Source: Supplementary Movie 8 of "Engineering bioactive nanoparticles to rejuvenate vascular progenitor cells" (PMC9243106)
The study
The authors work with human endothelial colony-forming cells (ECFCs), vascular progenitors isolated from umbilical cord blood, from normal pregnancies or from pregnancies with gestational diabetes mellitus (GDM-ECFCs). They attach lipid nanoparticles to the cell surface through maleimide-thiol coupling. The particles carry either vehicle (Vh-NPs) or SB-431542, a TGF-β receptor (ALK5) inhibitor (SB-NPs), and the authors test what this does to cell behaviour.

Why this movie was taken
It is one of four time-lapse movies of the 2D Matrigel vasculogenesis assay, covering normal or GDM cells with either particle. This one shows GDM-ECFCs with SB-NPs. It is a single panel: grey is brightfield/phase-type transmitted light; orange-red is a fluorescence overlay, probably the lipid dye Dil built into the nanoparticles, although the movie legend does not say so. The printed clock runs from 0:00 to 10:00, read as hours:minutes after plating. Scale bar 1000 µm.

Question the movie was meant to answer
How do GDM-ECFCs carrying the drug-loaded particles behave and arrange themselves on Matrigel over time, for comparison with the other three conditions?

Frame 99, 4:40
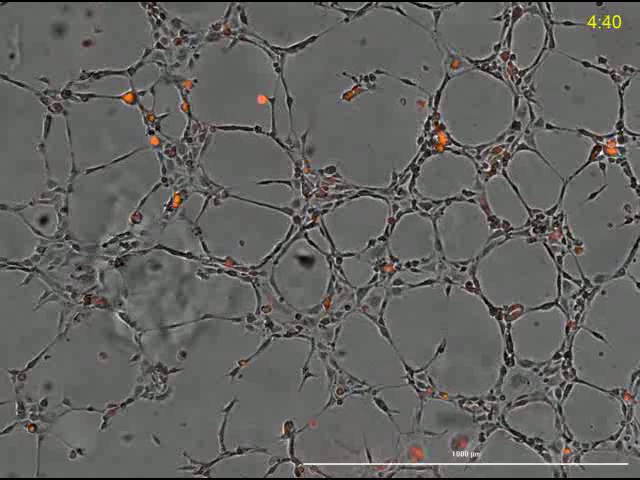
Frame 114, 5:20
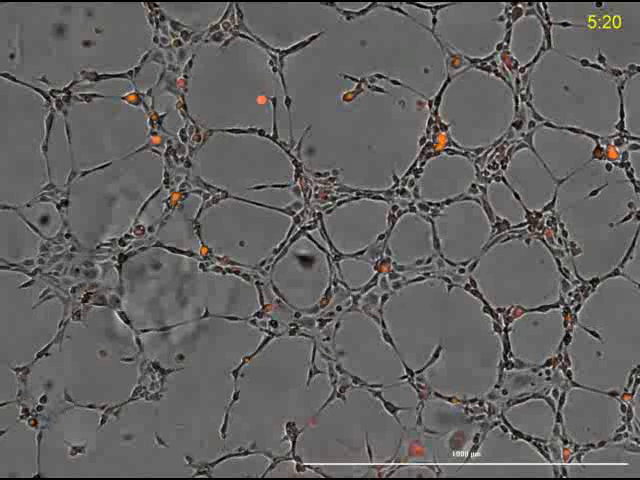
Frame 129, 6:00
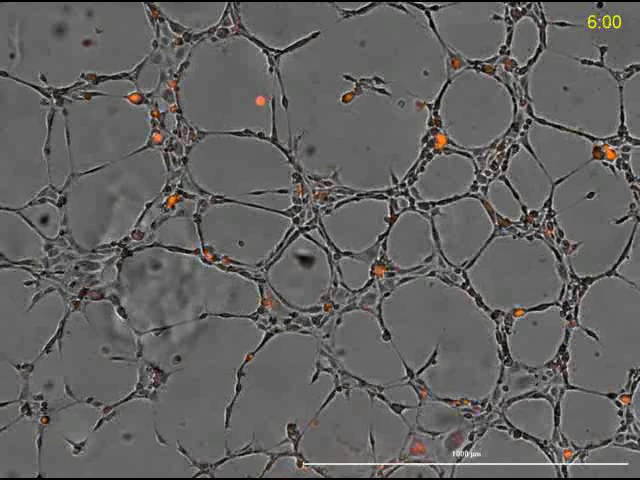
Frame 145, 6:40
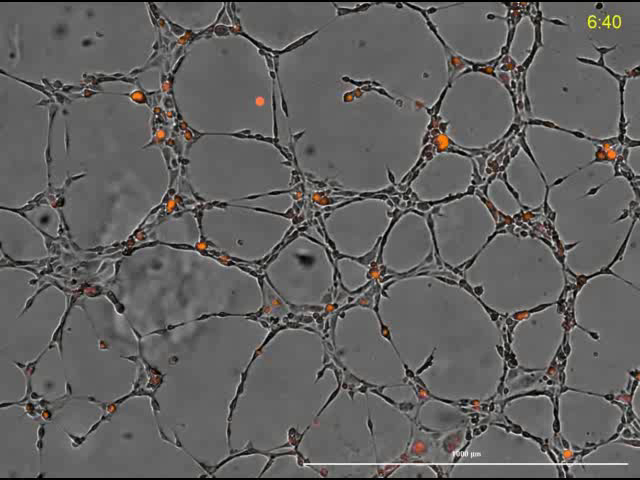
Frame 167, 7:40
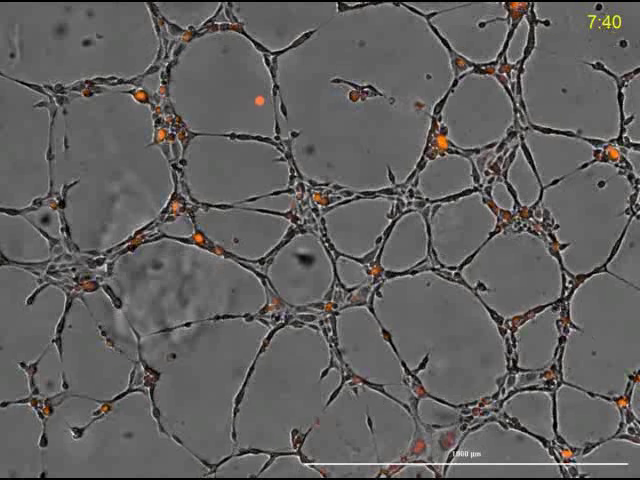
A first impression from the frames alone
Dil-type signal re-emerges in more cells late, as compact bodies within cords. Frames: few cells in these cords are strongly positive at 2:40 to 3:40, but many discrete positive bodies are present at 7:20 and 10:00, some in cord stretches where no positive cell was obvious earlier. Bleaching or dye loss cannot raise a signal. Inference: loaded cells may sort into nodes, cells may round and stack, or particles first spread over the surface may be gathered or internalised into a small perinuclear pool that passes the display threshold. Transfer of particles or labelled membrane between neighbours is also possible. Internalisation or transfer would matter to the method, because it changes where and to which cells the drug is delivered.

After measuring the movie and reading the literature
Late orange bodies return as cords tighten
The orange particle label fades as the cells flatten and partly returns later as bright cell-sized spots in the cords of this one movie; compaction of already labelled cells, helped by the display and video compression, is the likeliest reason, but the cause was not shown and uptake of particles is untested.

Two tests decide less than hoped, so they come first. If bodies brighten because cells compact, the network should tighten locally where they appear. It did not measurably: textured area fell more than at matched points in 20 of 48 sites (p = 0.40), and dark area rose more in 31 of 48 (p = 0.08). And 25 of the 48 new bodies crossed my threshold within an unchanged image, as the video codec updated colour. The onset time of single spots therefore cannot be trusted. The decisive test, dye summed per tracked cell, cannot be run on these overlays.

What is seen remains. Cells are coloured while round at 0:00, lose colour as they spread, and colour partly returns in cords and nodes. Using only refresh frames, coloured area rises from 1,604 px at f73 to 4,209 at f217, and strict bright pixels from 502 to 1,172, about a third of the starting value. An off-network particle does not brighten. So the first reader's observation holds, with a minimum that compression exaggerates.

The cause is inferred. I favour brightening of existing label as cells round, stack and gather (about 55%). Field-wide, colour rises as the textured network area falls (r = -0.91, with a shared time trend). The overlay hides weak dye on pale flat cells in all four tube movies. Of 48 new bodies, 43 had colour within 20 px one image earlier (chance 23-66%); on refresh frames, 33 of 41. In one case a faintly pink flat cell is replaced by a compact orange body at the image change, before any refresh. Against this, Movie 7 compacts as much with no strict rise, and the strict rise is absent in all three sister movies; only Movie 7 rises clearly at the weaker threshold. Label load, cell line or the well may matter; one movie per condition cannot say, and no drug effect follows.

Uptake or gathering of particles remains open (about 20% as main cause). A few pairs show a compact spot in a cell that still looks spread, but the clearest straddle a codec refresh. The paper's Supplementary Fig. 5D has a bright spot near the nucleus in one cell, and liposomes bound to stem cells can be half internalised in a day. Transfer is unnecessary, as nearly all cells start labelled.

The tube-assay figures, Fig. 5 and Supplementary Figs 8 and 9, show networks, not Dil; the text passages read do not report the return. The practical message is modest: do not read dye loss, gain or uptake from these overlays. Raw fixed-exposure fluorescence per tracked cell with an extracellular quencher would decide.

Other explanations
1. Gathering or internalisation of particles inside cells (about 20% as main cause). For: in a few of the 48 event pairs a broad pink cell gains a compact orange spot while its outline stays spread (for example #14, #18); Suppl. Fig. 5D has one cell with a bright spot near the nucleus. Against: #14 and #18 straddle refresh f145, and at this resolution a round cell over a flat one looks the same. No membrane marker, quencher or optical section: untested.
2. Cells moving, sorting or stacking into nodes (about 15% as main cause). For: cells converge on the left node and 43/48 have colour nearby. Against: 2 of 48 light up with no bright body nearby in the earlier image, though arrival within 20 min or from out of focus cannot be excluded.
3. Codec and overlay display. A large modifier, shown for single events (25/48 within an unchanged image), not sufficient for the total: refresh-only strict pixels still double. About 5% as sole cause.
4. Gain or focus: references do not brighten; small focus shifts remain possible. About 3%.
5. Contact transfer to unlabelled cells: about 2%; almost all cells start coloured. The authors' negative supernatant test (Suppl. Fig. 5B-D) does not test contact.
6. Dying, rounded or autofluorescent cells: untested.

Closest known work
Nearest opened: PMC9243106 (source): same cells, particles, dye; claims surface retention and division between daughters; no time course of Dil in tubes. PMC9953681 (passages opened): liposomes bound to MSCs, about 50% internalised at 24 h (small complexes, low collagen) or about 23% (more collagen); same surface-or-inside question, different cell, coupling and assay. PMC10353338 (passages opened): patchy DiI and suggested DiI transfer; free dye in tumour cells. PMC9320254 and PMC4590807: search abstract only, not opened. What is left as new is only the description: Dil colour falls during spreading and partly returns during network consolidation, in 1 of 4 movies by the strict measure. I found no paper describing it in 6 searches, which is a limited search.

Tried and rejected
Local compaction at new bodies: tested, not supported by textured area (20/48, p = 0.40); weak for dark area (31/48, p = 0.08). Timing of single onsets: rejected as evidence, since 25/48 occur within an unchanged image. Codec as the whole cause: rejected by refresh-only counts. Blend as the whole cause: strict pixels brighter than background also double. Rising gain: free particle falls. General or drug effect: strict rise in 0 of 3 sister movies. Integrated dye: not measurable.

